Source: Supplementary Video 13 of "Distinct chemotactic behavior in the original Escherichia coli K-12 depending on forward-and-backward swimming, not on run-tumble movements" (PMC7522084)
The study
The authors compare the motility of ATCC10798, one of the original E. coli K-12 clones, with that of W3110, a K-12 derivative used as the wild type for chemotaxis. They look at swimming paths, flagellar filaments and motors, in liquid and in structured surroundings such as soft agar or agarose.

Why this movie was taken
It films both strains in medium containing 15% (wt/vol) Ficoll, a polymer that makes the medium more viscous, to compare with their swimming in ordinary liquid and in agarose. Left panel: ATCC10798; right panel: W3110 (labelled). The cells are unlabelled and the image is greyscale; it looks like phase contrast, although the caption does not name the method. Flagella are not labelled. The printed clock at lower right runs from 0.0 to 14.9, evidently in seconds, over 300 frames (about 0.05 s apart). Scale bar 20 µm (top left).

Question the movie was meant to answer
How do cells of each strain move in medium with Ficoll, how do their paths and directions change over time, and do the two strains differ?

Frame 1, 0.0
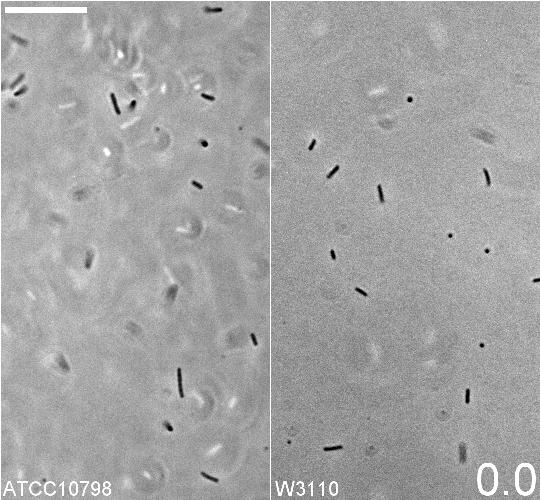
Each rod is a single *E. coli* cell, which normally swims by rotating several helical flagella with ion-driven motors in its envelope. From other work, counterclockwise rotation gathers the filaments into a bundle that pushes the cell forward while the body counter-rotates. When CheY-P binds a motor it favours clockwise rotation, which disrupts the bundle, and the cell tumbles and reorients. At this scale drag overwhelms inertia, so a cell stops almost at once when thrust stops. Ficoll should raise the load on motors and bodies several-fold, slowing rotation, translation and the passive Brownian turning of cells. The movie tests how runs and turns hold up under that load in each strain.

At this moment both populations are dispersed mostly as single rods about 3–5 µm long, with a 7 µm ATCC10798 cell that is probably close to division. The cells point in many directions, with no shared heading. Some lie flat in focus, while compact dark spots may be cells seen end-on, or debris. Blurred or bright-centred ATCC10798 cells occupy other depths, so swimmers can leave the focal plane. More cells are visible in that panel, which may simply reflect sample density or depth. Flagella are unseen, and one frame cannot show who is swimming.

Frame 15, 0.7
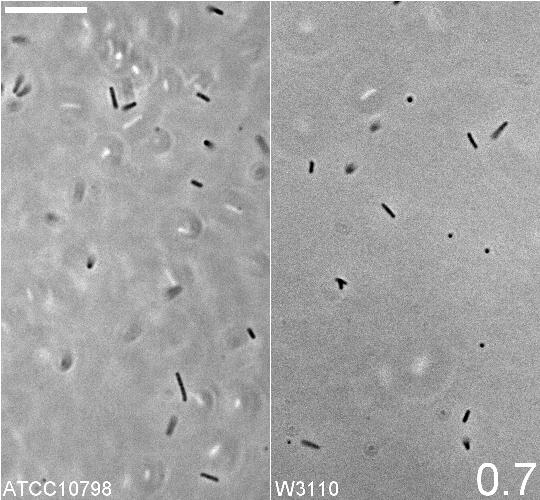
The W3110 cells are swimming, so their motors still generate useful thrust in Ficoll. Several advance 4–10 µm in 0.7 s, roughly 6–14 µm/s, in different directions, which argues against flow. Some hold a fairly steady heading, consistent with an intact bundle. One rod swings through an end-on view and then blurs, probably during a tumble or steep turn in depth. Two others converge and overlap, perhaps touching or merely crossing at different depths.

ATCC10798 cells are far slower, but a few already travel. An upper rod about 5 µm long slides 1.4 µm along its own long axis (about 2 µm/s), and the long cell slides about 1 µm along its axis. Most others pivot and rock within about 1 µm. The upper rod's angle swings by 20–30° and back in under half a second, which seems too large for Brownian turning in this medium, so its motors probably turn. Slow rotation, poor bundling or frequent clockwise switching could each keep the rest local; unseen flagella leave this open. The long ATCC10798 cell now shows a mid-cell constriction, supporting late division.

The compact W3110 spots stayed fixed, so they are probably debris or stuck cells rather than end-on swimmers.

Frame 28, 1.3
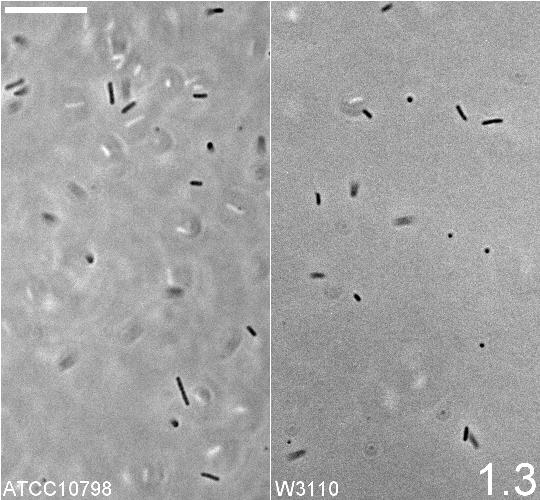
The W3110 cells keep alternating runs with reorientations in Ficoll. Two rods travel about 7–8 µm in 0.65 s (11–12 µm/s) on nearly constant headings, as expected if counterclockwise motors hold a bundle together. A third swings steadily through roughly 140° over about 0.5 s while advancing under 3 µm, a likely tumble in which thrust goes into turning. Another tips nearly end-on, then lies flat and blurs as it leaves the focal plane. The two overlapping cells separate by several micrometres, so they crossed or touched briefly without sticking.

ATCC10798 cells move little but not aimlessly. The upper rod slides another 1.3 µm along its axis at about 2 µm/s, and the long constricted cell about 1 µm, each on the course it already had. Most others shift under 1 µm, including blurred ones at other depths, which argues against attachment to one surface as the sole cause. Several rods rock back and forth about every 0.3–0.45 s. Such repeated return suggests body wobble from turning flagella, so in the sliding cells the torque does become slow thrust. One rod tips nearly end-on without travelling.

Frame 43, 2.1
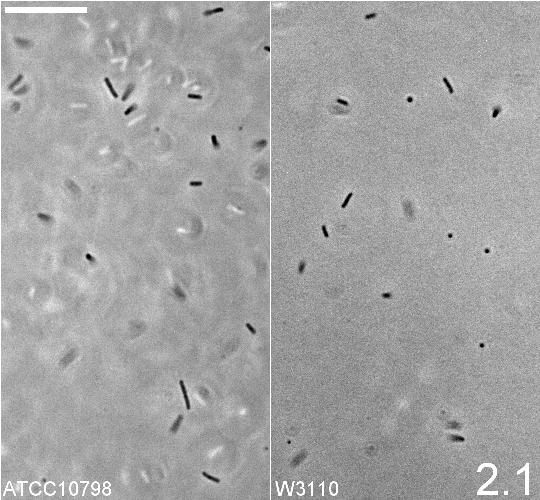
The W3110 cells show both halves of run-and-tumble behaviour in Ficoll. One rod slows from about 14 to 5 µm/s for 0.1–0.15 s as it swings about 35° and back, then swims along its long axis at roughly 12–16 µm/s, as expected if its bundle loosened and re-formed. Another holds its heading for 7–8 µm at about 10 µm/s. Turning is often three-dimensional: one cell rotates through an end-on view and lies flat, ending only about 3 µm away. A second swings about 60° over half a second, then tips out of plane. Such prolonged turns might reflect viscous drag slowing flagellar rearrangement, but the filaments are unseen.

The ATCC10798 cells split into slow gliders and cells that turn locally. The upper rod advances about 1.5 µm along its axis while its body rocks by 20–30° and returns every 0.4–0.5 s, which strengthens the case for flagella-driven wobble and ties it to propulsion. The long constricted cell glides about 1.1 µm with a shallower, faster rocking. The previously end-on rod below the long cell tips toward the focal plane without swimming off, so end-on orientation was not hiding a run there.

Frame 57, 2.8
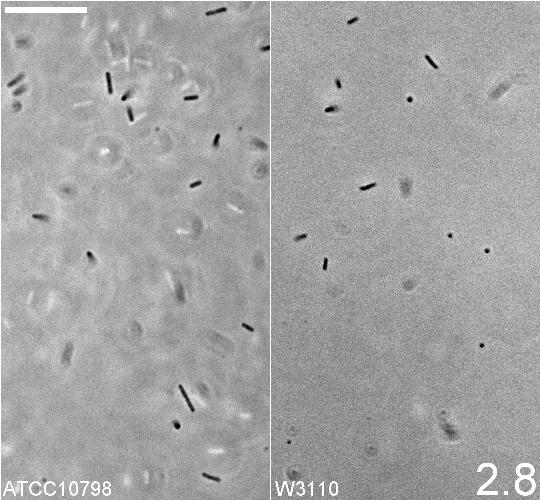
W3110 cells now show that body wobble and propulsion can coexist in Ficoll. Two neighbouring rods run straight in opposite directions, each covering 7–8 µm (about 10–12 µm/s). One rocks by tens of degrees along its path, and the other passes through an end-on view yet keeps advancing. An off-axis bundle pushing a counter-rotating body would produce such motion, so body angle alone is a weak sign of a tumble. True changes of heading also occur: one rod swings about 70° in 0.3 s and then swims at roughly 10 µm/s, while another slides sideways, turns through end-on and moves off in a new direction. Two more blur out of focus.

ATCC10798 cells rock through similar angles but cover far less ground. The upper rod and the long constricted cell continue their slow axial glides, by 1.3 and 1.0 µm, while other rocking rods shift only a few tenths of a micrometre. Wobble therefore accompanies both travel and its absence in this strain; slow motors, weak thrust or poor bundling remain possible. The rod below the long cell now turns end-on again, still in place, and the constricted cell has not separated.

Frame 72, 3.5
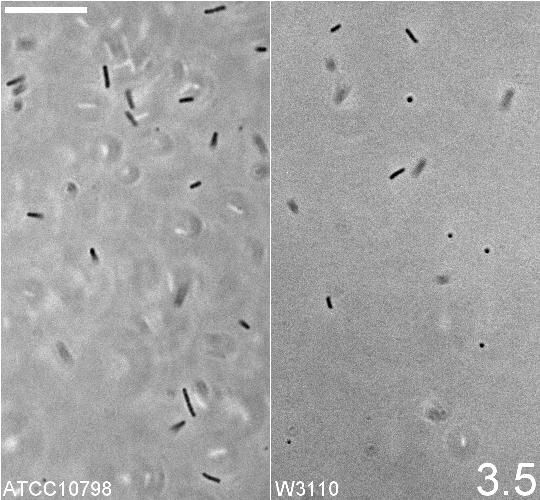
W3110 cells keep converting motor torque into travel while their bodies rock. One rod moves 8 µm in 0.75 s (10–11 µm/s) as its angle rises and falls by 10–20° about every 0.15 s; another covers 9–10 µm on a nearly straight path. A third swings by about 100° yet keeps advancing, ending 8 µm away and drifting out of focus, which reinforces that body angle alone does not mark a tumble. A likelier tumble is the rod that stalls for about 0.2 s nearly end-on, then lies over at a new angle and moves off into another depth.

ATCC10798 rods rock two to three times more slowly, every 0.3–0.45 s, and shift under 2 µm. The upper rod is the fastest, sliding 1.7 µm along its axis. If this rocking reports body roll, its slower pace points to slower flagellar rotation, which would help explain the weak travel; bundles that form badly could add to it, but are unseen. Frame spacing leaves the W3110 rate less certain than the ATCC10798 one. The cell below the dividing one turns from end-on to flat and swings tens of degrees, still in place.

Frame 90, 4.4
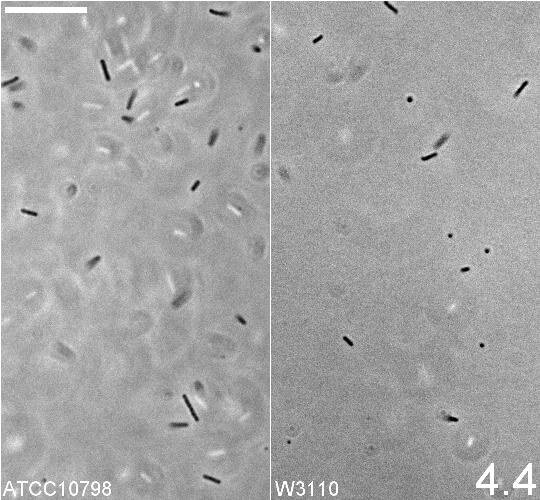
W3110 cells are mostly in sustained runs, so their thrust stays coordinated for most of a second in Ficoll. One rod covers about 10 µm in 0.9 s (11–12 µm/s), and its body tilts without breaking its path. Two others travel 8–9 µm in similar directions, one trailing the other; their different focus suggests they are passing at different depths rather than attached. Another rod holds position for 0.2–0.3 s, turns through a nearly end-on view, then advances at about 9 µm/s as it lies flat. That sequence fits a tumble followed by a run, although swimming up through the focal plane could mimic the pause.

ATCC10798 cells mostly shift 2 µm or less, but several spend that distance on a steady course. The upper rod, the dividing cell and a third rod near the right side each slide about 1.3–1.6 µm along their axes, rocking regularly as they go, with no pause or sharp turn. Others turn locally: one rod swings by tens of degrees and returns within about 0.5 s, and the cell below the dividing one again passes through end-on to flat in place. Slow propulsion and turning on the spot thus coexist in this strain.

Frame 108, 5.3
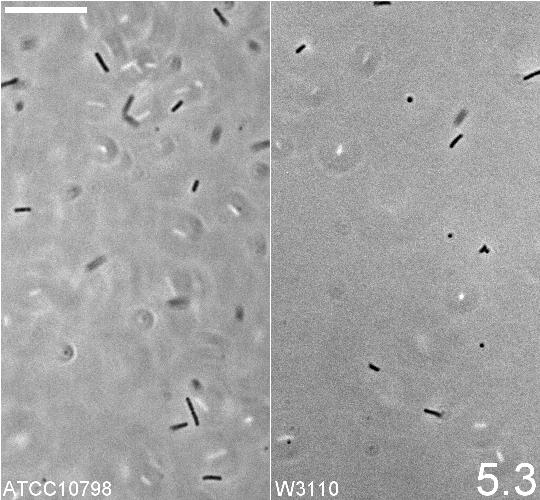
W3110 cells keep swimming even while their bodies gyrate strongly. A short-looking rod sweeps through more than 90°, passes end-on and tilts the other way, yet advances about 7 µm at 7–8 µm/s. A steeply pitched body wobbling around its swimming axis could produce those large projected swings without a tumble. It now overlaps a fixed spot, touching it or crossing at another depth. Another rod rocks but travels about 9 µm at 10 µm/s, and the two trailing cells keep their common course. One rod creeps for half a second, then turns about 25° and speeds up to roughly 8 µm/s, as if a partly disrupted bundle re-formed.

ATCC10798 cells shift at most about 2 µm. The upper rod makes the most of it, sliding 2 µm along its axis while rocking and returning roughly every 0.45 s, and a rod at the far left drifts almost as far on a steady course. Others turn more progressively, by about 40–90°, in place. One blurred rod has been turning the same way throughout, so its turning is neither wobble nor random; a lopsided bundle driving it in a tight circle is one guess. The constricted cell remains unseparated.

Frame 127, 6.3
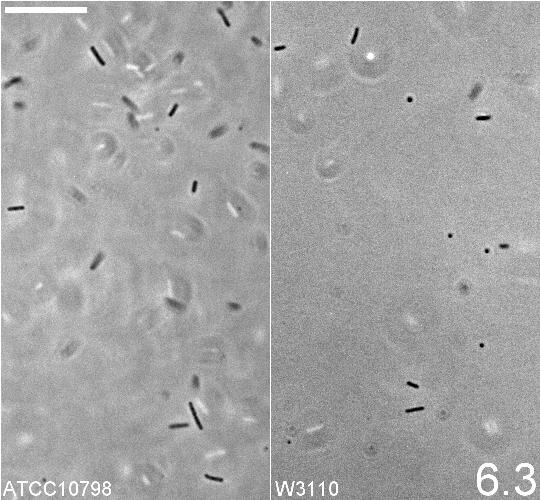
W3110 cells complete both gentle and abrupt direction changes here. The rod that had reached the fixed spot is not held by it. It pivots beside the spot through strongly differing angles for about 0.7 s, staying within roughly 3 µm, then departs at about 9 µm/s. This fits a prolonged tumble, perhaps with steric contact, followed by bundle recovery. Another cell at the upper edge turns steadily from nearly level to steep but still covers about 10 µm, so its thrust persisted through a curved run. The trailing pair advances 7–9 µm on its shared course, while one lower rod manages under 5 µm as it swings through about 45°.

ATCC10798 cells still shift about 2 µm or less. The gliders keep their courses, the upper rod covering 1.8 µm and the dividing cell 1.4 µm. Two rods meeting in a V hinge without travelling: the upper one swings about 70° through vertical over roughly 0.7 s, with its end staying beside its partner. They may be linked or merely overlapping. An end-on cell also tips flat in place, so slow travel in some cells contrasts with turning alone in others.

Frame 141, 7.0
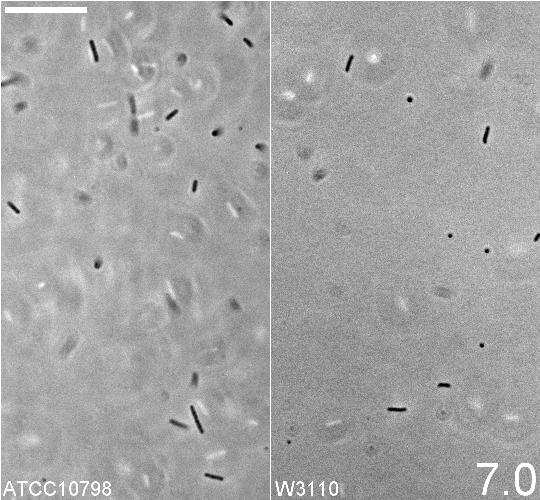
W3110 cells here show that turning and speed can change separately. The short gyrating rod freed from the fixed spot swims out of view, covering about 8 µm at 12 µm/s while its projected angle swings both ways, so its bundle evidently recovered. Another rod, one of the trailing pair, turns from level to nearly vertical over 0.7 s. It barely moves for the first 0.2 s, then leaves at about 6–9 µm/s with its former rear pole leading, so it backs away rather than swinging its front round. Its bundle may have re-formed at the other pole; in other work a switch to clockwise rotation can lock the hook and flip filaments to the opposite side of the cell (PMC5703839). In contrast, the longer lower rod keeps its heading but slows from roughly 8 to 4 µm/s, perhaps from partial loss of coordinated thrust, as its neighbour swims the opposite way at about 11 µm/s.

ATCC10798 cells still shift only 1–2 µm at most. One rod rocks to a net turn of about 40°, and two tip toward end-on in place. The V-shaped pair straightens nearly end to end without parting, which favours a flexible link, possibly between recently divided daughters, over chance overlap.

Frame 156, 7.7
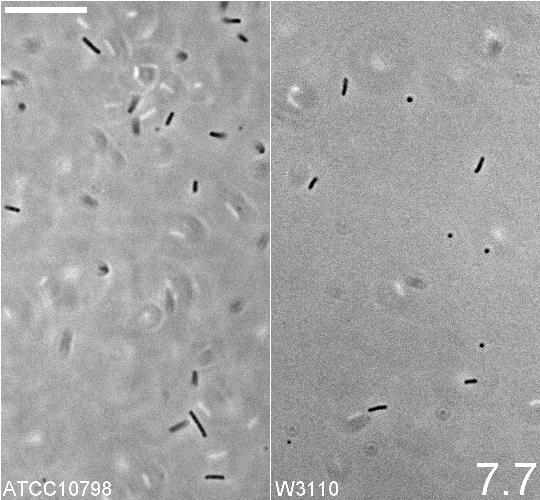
W3110 cells can lose and regain speed in Ficoll without turning. The longer lower rod creeps at about 4 µm/s for the first 0.2–0.3 s, then reaches roughly 8 µm/s on nearly the same heading. That fits a partial loss of bundle thrust followed by recovery, perhaps too few motors switching to reorient the body. Its former neighbour keeps running the opposite way at 9–10 µm/s. Two upper rods cover 6 and 8 µm while their bodies swing by tens of degrees and return, so the wobble again costs them no net direction. A third W3110 rod turns from nearly end-on to flat, moving under 3 µm, a likely tumble or a slow, steep rise into focus.

ATCC10798 cells shift less than 2 µm. Two rods swing away and back within about 0.5–0.6 s, whereas the cell beside the dividing one turns steadily through about 45°, so rocking and lasting turns coexist. The hinged pair bends again without parting, further supporting a flexible link.

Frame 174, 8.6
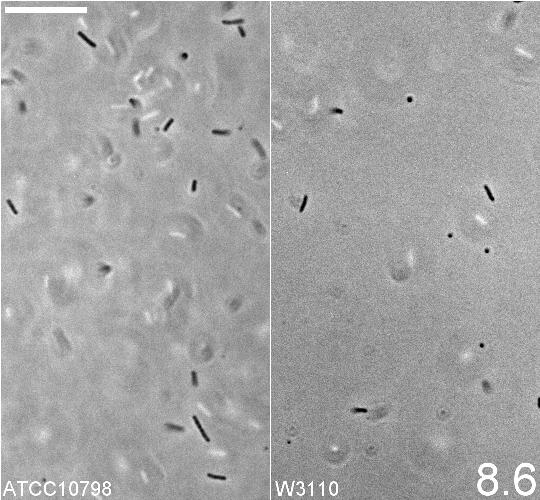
W3110 cells show two ways of changing direction. The upper rod slows from about 11 to 4 µm/s, then swings by nearly 90° and blurs within about 0.15 s, so thrust falls before the body reorients, as expected if its bundle were opening into a tumble. The rod across from it instead turns by about 45° while still averaging 8 µm/s, and its path bends with it, so this is a real curved run rather than wobble. The longer lower rod slows again, from roughly 7 to 3–4 µm/s, and tips steeply as an out-of-focus cell passes the other way; a partial loss of thrust or motion into depth could explain it.

ATCC10798 cells again shift under 2 µm. One swings by about 45°, returns and swings out again within 0.9 s, while the cell beside the dividing one makes another progressive turn of about 40°. The upper member of the hinged pair tips steeply, opening a projected gap of about 3 µm, which makes the proposed link less secure.

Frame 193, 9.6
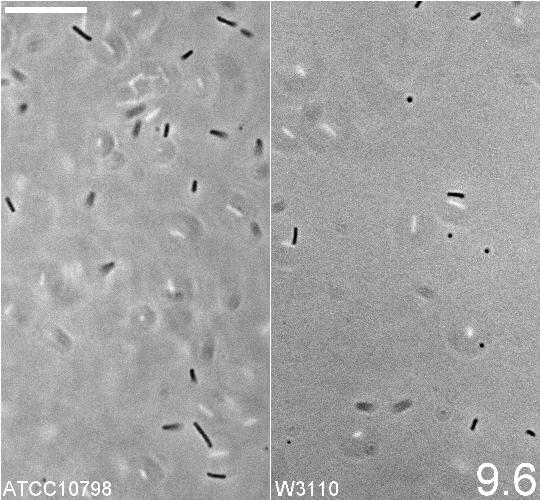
W3110 cells reverse twice in this interval without turning round. One rod slows to about 3 µm/s, turns through roughly 60° within 0.3 s, then holds its new heading at about 10 µm/s with its former rear pole leading. It is the rod that backed away earlier, so it has now exchanged its leading end twice, as if its bundle re-forms at whichever pole the filaments reach first. Two other rods run about 8 and 10 µm while their bodies tilt back and forth; the second swims up into focus as it goes.

The longer lower W3110 rod also backs up. It creeps about 2 µm one way, stalls, then moves about 3 µm back at roughly 6–10 µm/s with its body nearly level. A bundle re-formed at the opposite pole would do this, although the cell blurs afterwards and may also be moving in depth.

ATCC10798 cells still shift under 2 µm, the upper rod and the dividing cell the farthest, at 1.9 and 1.5 µm along their axes. One end-on cell lies flat in place, and a close pair of rods unfolds to nearly end to end with only a narrow gap, keeping a flexible link plausible. The dividing cell remains unseparated.

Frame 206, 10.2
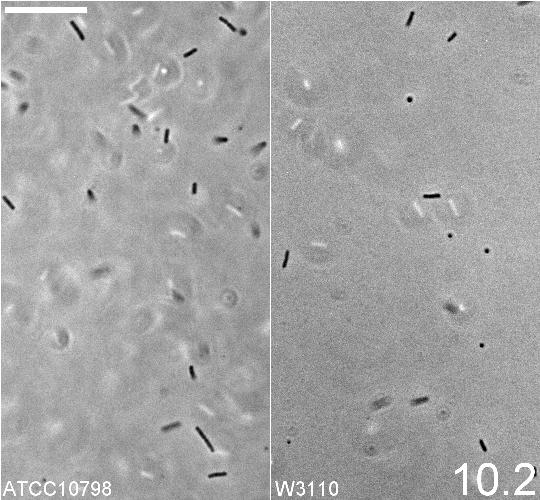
W3110 cells are mostly running, and one shows how quickly thrust can return. At the far edge, a rod that had just stalled and tilted off its course swings back by some 60–70° within roughly 0.2 s, then leaves at about 15–20 µm/s, only about 20° from the course it held before stalling. Its bundle probably loosened and re-formed at the same pole, so a pause with a large body swing need not reorient the cell. Disruptions in Ficoll can therefore be brief as well as prolonged. Its neighbour swings by tens of degrees after a short advance and leaves on a bent path, a gentler reorientation. Three other rods hold course at about 10–12 µm/s while their bodies tilt slightly. Two defocused swimmers meet in projection, but their opposite focal contrast suggests they are crossing at different depths.

ATCC10798 cells again shift under 2 µm. The steady gliders continue at 1.5–2 µm/s, one tips through end-on and lies over at a new angle within about 0.5 s, and another turns by some 60° in place. In the close end-to-end pair, one rod tips nearly end-on while staying at its partner's pole, which supports a flexible link. The dividing cell remains unseparated.

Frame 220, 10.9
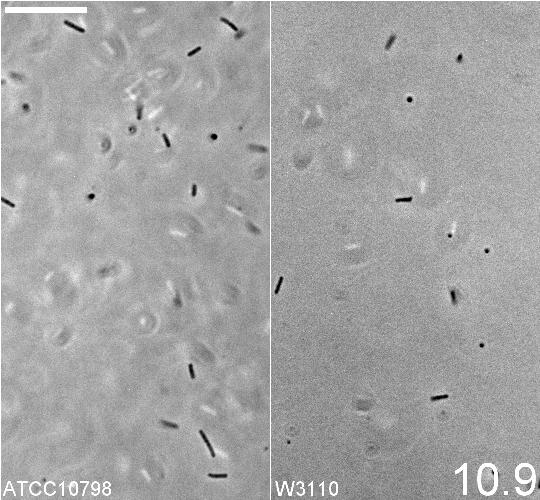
W3110 cells reverse as well as turn here. An upper rod slows, swings through level in 0.1–0.15 s, then leaves at about 10 µm/s on a heading some 60–70° away, with its former rear pole leading. Its body rotated one way while its motion went the other, so this brief tumble ended with the bundle pushing from the opposite end. Another rod comes into focus as it advances 2–3 µm, stops for about 0.1 s, then moves about 4 µm back, again rear pole first, while its body turns only about 40°; motion in depth could contribute. Two other rods run at about 9–10 µm/s, and a defocused swimmer passes one of them without either deviating, so they cross at different depths.

ATCC10798 cells still shift under 2 µm. Two rods tip fully end-on, while others swing by 30–50° in place. Their turning therefore includes pitch as well as in-plane rotation. The upper rod and the dividing cell nonetheless keep sliding along their axes, by 1.3 and 1.1 µm, so local turning is not the whole strain's behaviour. The dividing cell remains unseparated.

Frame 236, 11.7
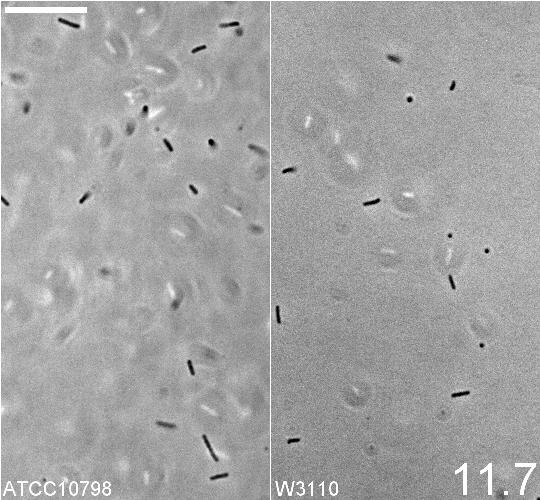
W3110 cells continue to run, and one reverses cleanly. The rod that backed up just before runs on for about half a second at 9–10 µm/s, stalls for roughly 0.1 s, then retraces its path at about 7 µm/s. Its body stays in focus and turns by less than 10°, so the leading pole changed without the cell turning round. Three other rods cover 7–8 µm in 0.8 s (about 9–10 µm/s), including a steeply pitched one whose projected angle swings both ways without halting it. A rod entering from the edge passes over a fixed spot at roughly 8 µm/s without catching, probably at another depth. A defocused swimmer swings from upright to nearly level within about 0.2 s and creeps off at roughly 4 µm/s, while the uppermost rod advances 4 µm and turns by about 90°, mostly in the last 0.3 s, a likely tumble.

ATCC10798 cells still shift under 2 µm. One end-on rod lies flat within 0.4 s, and another holds its angle for about 0.7 s, then turns by 30–45° almost at once. That abruptness suits switching or a filament rearrangement better than steady wobble. In the end-to-end pair, one rod swings about 45° beside its end-on partner's position, so a flexible link remains plausible.

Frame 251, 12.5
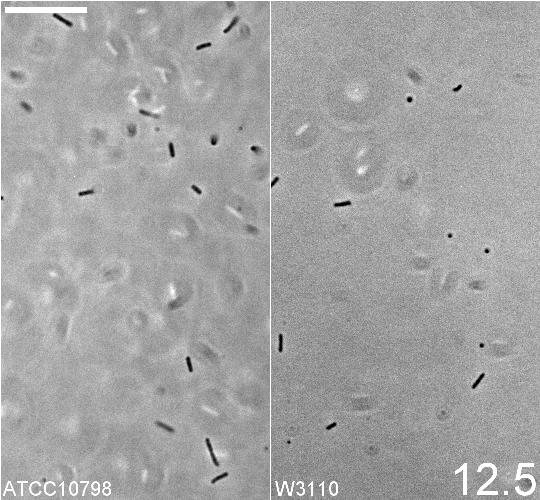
W3110 cells keep converting torque into travel, though individual cells regain thrust at different speeds after turning. Three rods run 7–10 µm in 0.75 s (about 9–13 µm/s); one flips its tilt briefly and recovers without leaving its path. A long lower rod, which earlier passed out of focus by the other long one, advances at about 5 µm/s, then bends its course upward by roughly 40° while accelerating to about 9 µm/s, so it turns under growing thrust. The rod that has just reversed swings by 60–90° within 0.2 s and moves off sideways at about 7 µm/s as it blurs, a quick tumble. In contrast, a short upper rod turns repeatedly for the whole interval within 2 µm, a prolonged one.

Two defocused W3110 rods close from about 7 to 5 µm, one moving roughly twice as far as the other, so they are probably separate swimmers converging rather than a linked pair.

ATCC10798 cells still shift under 2 µm. One end-on cell lies flat, and several others turn by 20–45° in place, while the upper rod, the dividing cell and the rod near the right side each glide 1.3–1.6 µm along their axes. The constricted cell remains joined.

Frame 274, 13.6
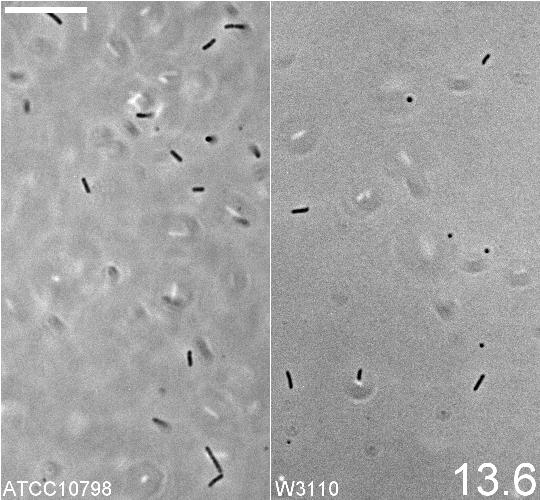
The clearest event is a reversal in W3110: the long lower rod that was accelerating upward advances about 4 µm at roughly 7 µm/s, stalls for about 0.1 s, then backs up over a similar distance at about 10 µm/s. It stays in focus and its body angle changes by only about 10°, so it did not turn round; the bundle may have re-formed at the opposite pole, as in the earlier reversals. Nothing visible blocks its path, so an obstacle does not seem necessary. The short upper rod has resumed a run at about 9 µm/s. Another rod swings about 40° and back without halting, while a lower one curves upward as it accelerates past a defocused cell, covering nearly 15 µm.

The two defocused W3110 neighbours separate from about 5 to 15 µm, confirming that they were only passing, although one looks two-lobed and flexible as it travels.

ATCC10798 cells shift by about 2 µm or less, the gliders again on steady courses. One of the local cells turns steeply, by some 70°, mostly in the last 0.4 s. The constricted cell stays joined, and its leading pole, after its slow glide, now meets its neighbour's, by contact or overlap.

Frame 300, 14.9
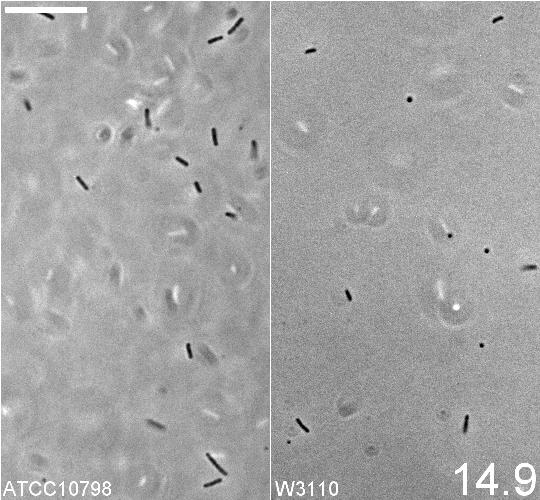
W3110 cells finish the movie still running in Ficoll, and the best of them hold thrust for more than a second. A short rod covers nearly 20 µm in 1.3 s (about 15 µm/s) on a gently curving course, as expected from a stable counterclockwise bundle. The long rod that had just reversed keeps going rear pole first for another 11 µm at about 8 µm/s, so a reversal can begin a full run rather than a brief recoil. Another cell comes into focus nearly end-on, drifts about 1 µm over 0.4 s, then lies level and leaves at roughly 8–9 µm/s, probably a tumble into a run. Near the upper edge, a rod swings towards level as it slows in the last 0.2 s. One cell shifts only about 3 µm sideways while its focal contrast reverses through an end-on view, so it probably swam through the focal plane.

ATCC10798 cells still shift about 2 µm or less. The upper rod ends its slow, smoothly curving glide near the top edge. Rods elsewhere turn by 80–100° in opposite senses, arguing against shared flow and for individual motor activity. The constricted cell stays joined; its pole parts slightly from its neighbour's, so that meeting was transient. Over 15 s, the strains differ mainly in how fast they travel, with the flagellar cause unseen.

